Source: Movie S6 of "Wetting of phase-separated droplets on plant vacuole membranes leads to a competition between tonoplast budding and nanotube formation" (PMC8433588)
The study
The authors use live confocal imaging of Arabidopsis thaliana embryos, with theory and synthetic vesicles, to study how vacuoles are remodelled into protein storage vacuoles during seed development. They examine storage-protein compartments inside the vacuole and the shape of the surrounding vacuolar membrane (tonoplast).

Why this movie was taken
A living embryo was exposed to 4 % 1,6-hexanediol, a chemical commonly used to probe the physical nature of compartments that have no membrane of their own. This is an excerpt of Movie S5 showing only the membrane channel, so the vacuole contents are not visible. Green is the tonoplast; the marker is probably GFP-TPK1, the tonoplast protein named in the paper's figure, but the movie legend does not name it. Single panel, no printed clock or scale bar. The parent movie covers about 19 µm x 22 µm, and 1 s of it corresponds to 7 s real time; the frame interval and the moment of hexanediol addition are not stated.

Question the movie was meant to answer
Does the shape of the tonoplast change during hexanediol exposure, and if so, where and how?

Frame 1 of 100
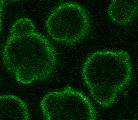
These are vacuoles in living Arabidopsis embryo cells, caught while they are being remodelled into protein storage vacuoles. The tonoplast marker, probably the channel GFP-TPK1, outlines each one. During seed filling, storage proteins such as 12S globulins and 2S albumins travel through the secretory pathway into the lumen, where they accumulate as reserves for the seedling. If these proteins form liquid-like droplets that wet the tonoplast, adhesion and interfacial tension could bend a flexible membrane with spare area around them. Hexanediol weakens many of the weak, largely hydrophobic contacts that hold such droplets together, so the test is whether membrane shape depends on them. It may also perturb membranes and osmotic balance directly.

At this point, several tonoplasts depart from the sphere that a simple, tense vacuole would adopt. One vacuole carries a domed bulge with a pinched neck and a smaller bulge at its opposite end; its neighbour tapers into a blunt lobe and has a small rounded bulge at the far corner, and another bears a small peak beside a swollen shoulder. The lumen channel of the parent recording shows a bright droplet filling each of these bulges, the lobe and the shoulder; the peak holds none and lies just beyond the shoulder droplet's edge. The nearly round vacuole also contains a large droplet, so a droplet does not always deform the outline, at least in this plane. Membrane signal is weak across the base of the dome, suggesting an open connection, though a closely attached vacuole remains possible. Whether hexanediol has already arrived is unknown.

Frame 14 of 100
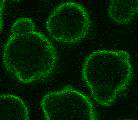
The tonoplast starts to relax, but only locally, and where a droplet is beginning to go. On the vacuole with two bulges, the smaller one becomes shallower: the inward bend on its outer side falls from about 0.4 to 0.25 µm deep, and its rounded, pinched outline gives way to a blunt corner whose sides run more smoothly into the main vacuole. On the peaked vacuole, the hollow between the peak and the swollen shoulder begins to fill, while the peak itself hardly changes height. The notches beside the lobed vacuole's small corner bulge also begin to fade.

The large dome keeps its pinched neck, the blunt lobe persists, and the round vacuole stays round, only marginally wider (about 4.8 to 4.9 µm). The membrane is therefore not rounding up everywhere, nor is there obvious swelling or shrinkage that would point to a strong osmotic response.

In the lumen channel of the parent recording, the droplets in the small bulge and the shoulder lose contrast over the same interval, so hexanediol has probably reached these cells. Weaker pull at a droplet's edge would let membrane tension flatten the bend. A slight rotation or focus shift could still contribute.

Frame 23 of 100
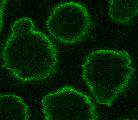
The tonoplast keeps relaxing at its inward bends. The small bulge flattens into a shallow corner, and on the neighbouring vacuole the hollow beside the little peak fills, leaving a broad, angular apex. The blunt lobe joins in: the inward-curved shoulder on one flank straightens, leaving a plainer taper. Even the large dome has begun to yield on its outer flank, where the bend is roughly a quarter shallower, while the flank facing the round vacuole is still fully notched, about 0.7 µm deep.

This loss of concave bends fits droplets weakening and no longer pulling the membrane around them. In the parent recording's lumen channel the small bulge's droplet has nearly disappeared. Size alone does not set the order, because the small droplet in the lobed vacuole's corner is still bright. The lobe's droplet is bright too, although its shoulder is straightening, so the pull may weaken before a droplet vanishes.

The round vacuole's section has widened to about 5.1 µm and the others have grown as well. The membrane also appears sharper, as it would if the focal plane moved nearer the vacuoles' widest part, so mild swelling can be neither shown nor excluded.

The jagged spikes appear abruptly at the same scan level on separate vacuoles, so they probably reflect embryo movement during scanning, perhaps from fluid disturbance, rather than tonoplast tearing or folding.

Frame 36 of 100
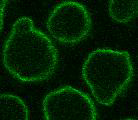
The large dome's neck keeps opening, mostly from one side. Its outer flank loses the inward kink, from about 0.35 to 0.2 µm deep, and runs almost straight into the main vacuole. The flank facing the round vacuole starts to give way too, but keeps a notch close to 0.6 µm deep. This gradual opening of the neck argues for one continuous tonoplast around dome and vacuole, making the attached-vacuole alternative less likely.

A kink like this is expected where a droplet's edge meets the membrane and pulls on it. In the parent recording's lumen channel, the dome's droplet fades to only slightly brighter than the surrounding lumen during this interval, as expected if hexanediol lowers its interfacial tension or adhesion and the bend opens. Why one side yields first is unclear; the membrane may be less free on the other side, or the dome may be tilting.

The lobed vacuole's small corner bulge collapses into a sharp corner as its own droplet fades. The vacuole keeps its taper, and the lobe still holds a bright droplet. The hollow beside the neighbour's peak has gone. The round vacuole widens very little in this interval. The jagged spikes vanished quickly without lasting damage, supporting movement during scanning.

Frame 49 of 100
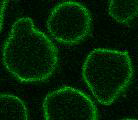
The dome keeps merging with its vacuole as its neck widens. The outer flank now runs as a nearly smooth slope, and the notch facing the round vacuole, the last strong inward bend here, opens from about 0.6 to under 0.5 µm deep. The tonoplast is approaching a pear shape. In the parent recording's lumen channel the dome's droplet fades completely into the surrounding lumen over this interval, so the weakening inward pull at the neck goes with the loss of the droplet. The membrane shows no pinching off or tearing.

Elsewhere relaxation is slow. The lobed vacuole's concave edge beside its sharp corner straightens, but the corner itself persists although its droplet has now gone. The lobe's tip rounds only slightly and still holds a fading droplet. The former small bulge has also lost its droplet, yet its corner comes and goes. Such corners could reflect spare membrane or contact with cytoplasmic structures, so losing a droplet's pull need not produce a sphere at once.

The round vacuole is slightly wider, now about 5.2 µm against 4.8 µm at the start, so its size can no longer be used to rule out mild swelling, although a focus shift would look similar.

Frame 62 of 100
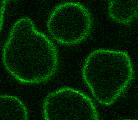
The tonoplast has nearly stopped relaxing in this interval. On the dome's outer flank, the slight hollow that still marked the neck fills out a little further, so that dome and vacuole share an almost continuous curve. The notch facing the round vacuole pauses: it varies from frame to frame but stays about 0.45 µm deep. The parent recording's lumen channel shows that the dome's droplet had already merged into the lumen, so a remaining droplet is unlikely to be holding that side. Outside contact may hold it, since the round vacuole lies close by, or the membrane there may simply be slow to redistribute.

At the opposite end of this vacuole, the corner smooths, returns and smooths again. Such reversible bending would suit a slack tonoplast with spare area, although small shifts in focus could mimic it. The droplets in the lobe and in the round vacuole now fade nearly to the level of the lumen, yet the lobed vacuole keeps its taper and corner. Weakening a droplet's pull removes a cause of bending without supplying the tension or volume needed to make a sphere.

The round vacuole's width is unchanged across this interval, so any swelling has paused as well.

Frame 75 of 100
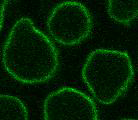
The tonoplast resumes relaxing at the last strongly bent part of the dome's neck. The notch facing the round vacuole becomes shallower, from about 0.45 to a little over 0.3 µm deep, and the rounded shoulder beside it flattens. It deepens briefly partway through, but ends as a modest kink in an almost straight slope. With the other flank already smooth, dome and vacuole now form a teardrop.

This late step cannot easily be put down to a droplet letting go, because in the parent recording's lumen channel the dome's droplet disappeared well before it. The membrane is more likely still rearranging after the pull has gone, as slack membrane slowly redistributes. A gain in lumen volume could also push the kink outward: the round vacuole widens by about 0.2 µm in this interval, and the teardrop's section grows as well. A change of focal plane could produce part of that growth, so swelling is possible rather than shown.

The lobed vacuole keeps its corner and taper, with at most a slightly rounder tip, although its lobe's droplet has now dissolved too.

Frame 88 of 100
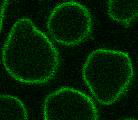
The tonoplast relaxes only a little more over this interval, and the vacuole that carried the dome keeps its teardrop shape. The kink on the flank facing the round vacuole deepens, nearly smooths out, then returns from frame to frame, but beneath this fluctuation it still becomes shallower, from about 0.33 to 0.26 µm deep. The dome's tip looks slightly blunter and flatter at the end, but that is too small and recent to call a trend.

A neck that flexes while slowly opening suits a slack membrane with area to spare and little tension to pull it round. No droplet is left in the dome in the parent recording's lumen channel, so a leftover patch is an unlikely cause of the kink. Contact with cytoplasmic structures or with the round vacuole, which now lies very close to this vacuole's side, could still favour bending at this spot, and small focus shifts may add to the variation.

The lobed vacuole keeps its sharp corner and taper, and the round one holds its width across this interval, though it is wider than at the start. Most of the visible relaxation therefore came earlier and was strongest at particular bends; whether mild swelling assisted it remains open.

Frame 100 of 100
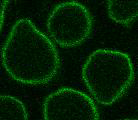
The tonoplast ends the movie still non-spherical, with no clear further relaxation. The teardrop vacuole's kink facing the round vacuole smooths, returns and softens again around a shallow depth of about 0.2 µm, so its state in the last frame is within its usual fluctuation. The dome's blunt tip did not last, so it was not the start of flattening. On the lobed vacuole, the sharp corner rounds and re-forms, while the lobe's outer flank goes from gently convex to nearly straight, leaving a more angular tip. That small shift away from a sphere suits a membrane with spare area and little tension, though a slight focus change could produce it.

Over the whole movie, the tonoplast did change shape during the exposure: the small bulge flattened early and the dome's neck opened more slowly. In the parent recording's lumen channel, the droplets inside those bulges dissolved over the same period, and the released label brightened the lumen without appearing outside the tonoplast. This fits droplets losing their pull on the membrane. The round vacuole also widened, from about 4.8 to 5.5 µm, so swelling or a shift of focus may have contributed. With no untreated comparison here, a direct effect of hexanediol on the tonoplast remains possible, although yeast vacuoles showed no obvious change after 10 min in 5 % hexanediol (PMC10376917).

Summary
In embryo vacuoles filling with storage protein, the tonoplast's shape reflects membrane area, lumen volume, tension and anything pulling on it. Droplets wetting the membrane could bend it into bulges. Times are frame numbers because the real interval is unstated.

At frame 1, one vacuole carried a necked dome and a small bulge; its neighbours had a lobe with a small corner bulge, and a peak beside a swollen shoulder. By frame 23 the small bulge had become a shallow corner, the hollow beside the peak had nearly filled, and the dome's outer flank was already opening. By frame 36 that flank was almost straight and the corner bulge had become a sharp corner. The dome-bearing vacuole was pear-shaped by 49 and a teardrop by 75; its last kink kept fading slowly, with fluctuation, until near the end. The lobed vacuole kept its taper.

The lumen channel of the parent recording shows droplets in the bulges. They dissolve in turn: the small bulge's by about frame 26, the shoulder's and corner's by about 40, the dome's by about 45, the lobe's and round vacuole's near 65. The sequence fits weakening droplet adhesion or interfacial tension on a slack membrane. The round vacuole's section also widens, from about 4.8 to 5.5 µm, so swelling cannot be excluded.

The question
Yes, the tonoplast changes shape during the exposure, mainly where it was bent inward at the bases of bulges. The small bulge flattens by frame 23. The dome's neck opens from about frame 15, outer flank first; the flank facing the round vacuole follows from about 24, its notch falling from 0.7 to 0.2 µm and turning a dome-bearing vacuole into a teardrop. The peak broadens and the lobe loses its shoulder, but the vacuoles do not all become spheres.

The movie clearly answers whether and where. It answers how only partly: bends smooth gradually, without visible tearing or pinching off, and the parent recording shows the droplets dissolving over the same period. Cause is still not proven: the time of hexanediol addition is unknown, no untreated control is shown, and swelling or a direct membrane effect could help.

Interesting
1. The dome's neck opens unevenly, and the kink facing the round vacuole halves in depth after the dome's droplet has gone (frames 49–100). A leftover droplet is therefore an unlikely explanation for the delay; slow redistribution of membrane, contact with the close round vacuole, or the cytoskeleton could hold that side. The asymmetry is fairly certain; its cause is not. Two-channel 3D imaging, with and without actin disruption, would test this, bearing in mind that hexanediol itself altered actin and microtubules in yeast (PMC10376917).

2. The lobed vacuole stays tapered with a sharp corner after both of its droplets have dissolved. Spare membrane or outside attachments could explain this. The washout movie likewise starts with a non-spherical vacuole that holds no distinct droplet. I am confident about the taper, less so about the corner's late softening and re-forming, since focus shifts could mimic it. Fast z-stacks and a membrane-tension probe would help.

3. The vacuoles' sections grow unequally: about 23 % for the round and teardrop vacuoles and 12 % for the lobed one, while the teardrop's outline lengthens by only about 2 %. Water uptake, perhaps from dissolving protein, would round a slack membrane in this way. However, the membrane also appears sharper with time, as expected if the focal plane moved toward the vacuoles' widest part. The growth in section is certain; its cause is not. Measuring 3D volume and area against osmotically matched controls would separate swelling from relaxation.

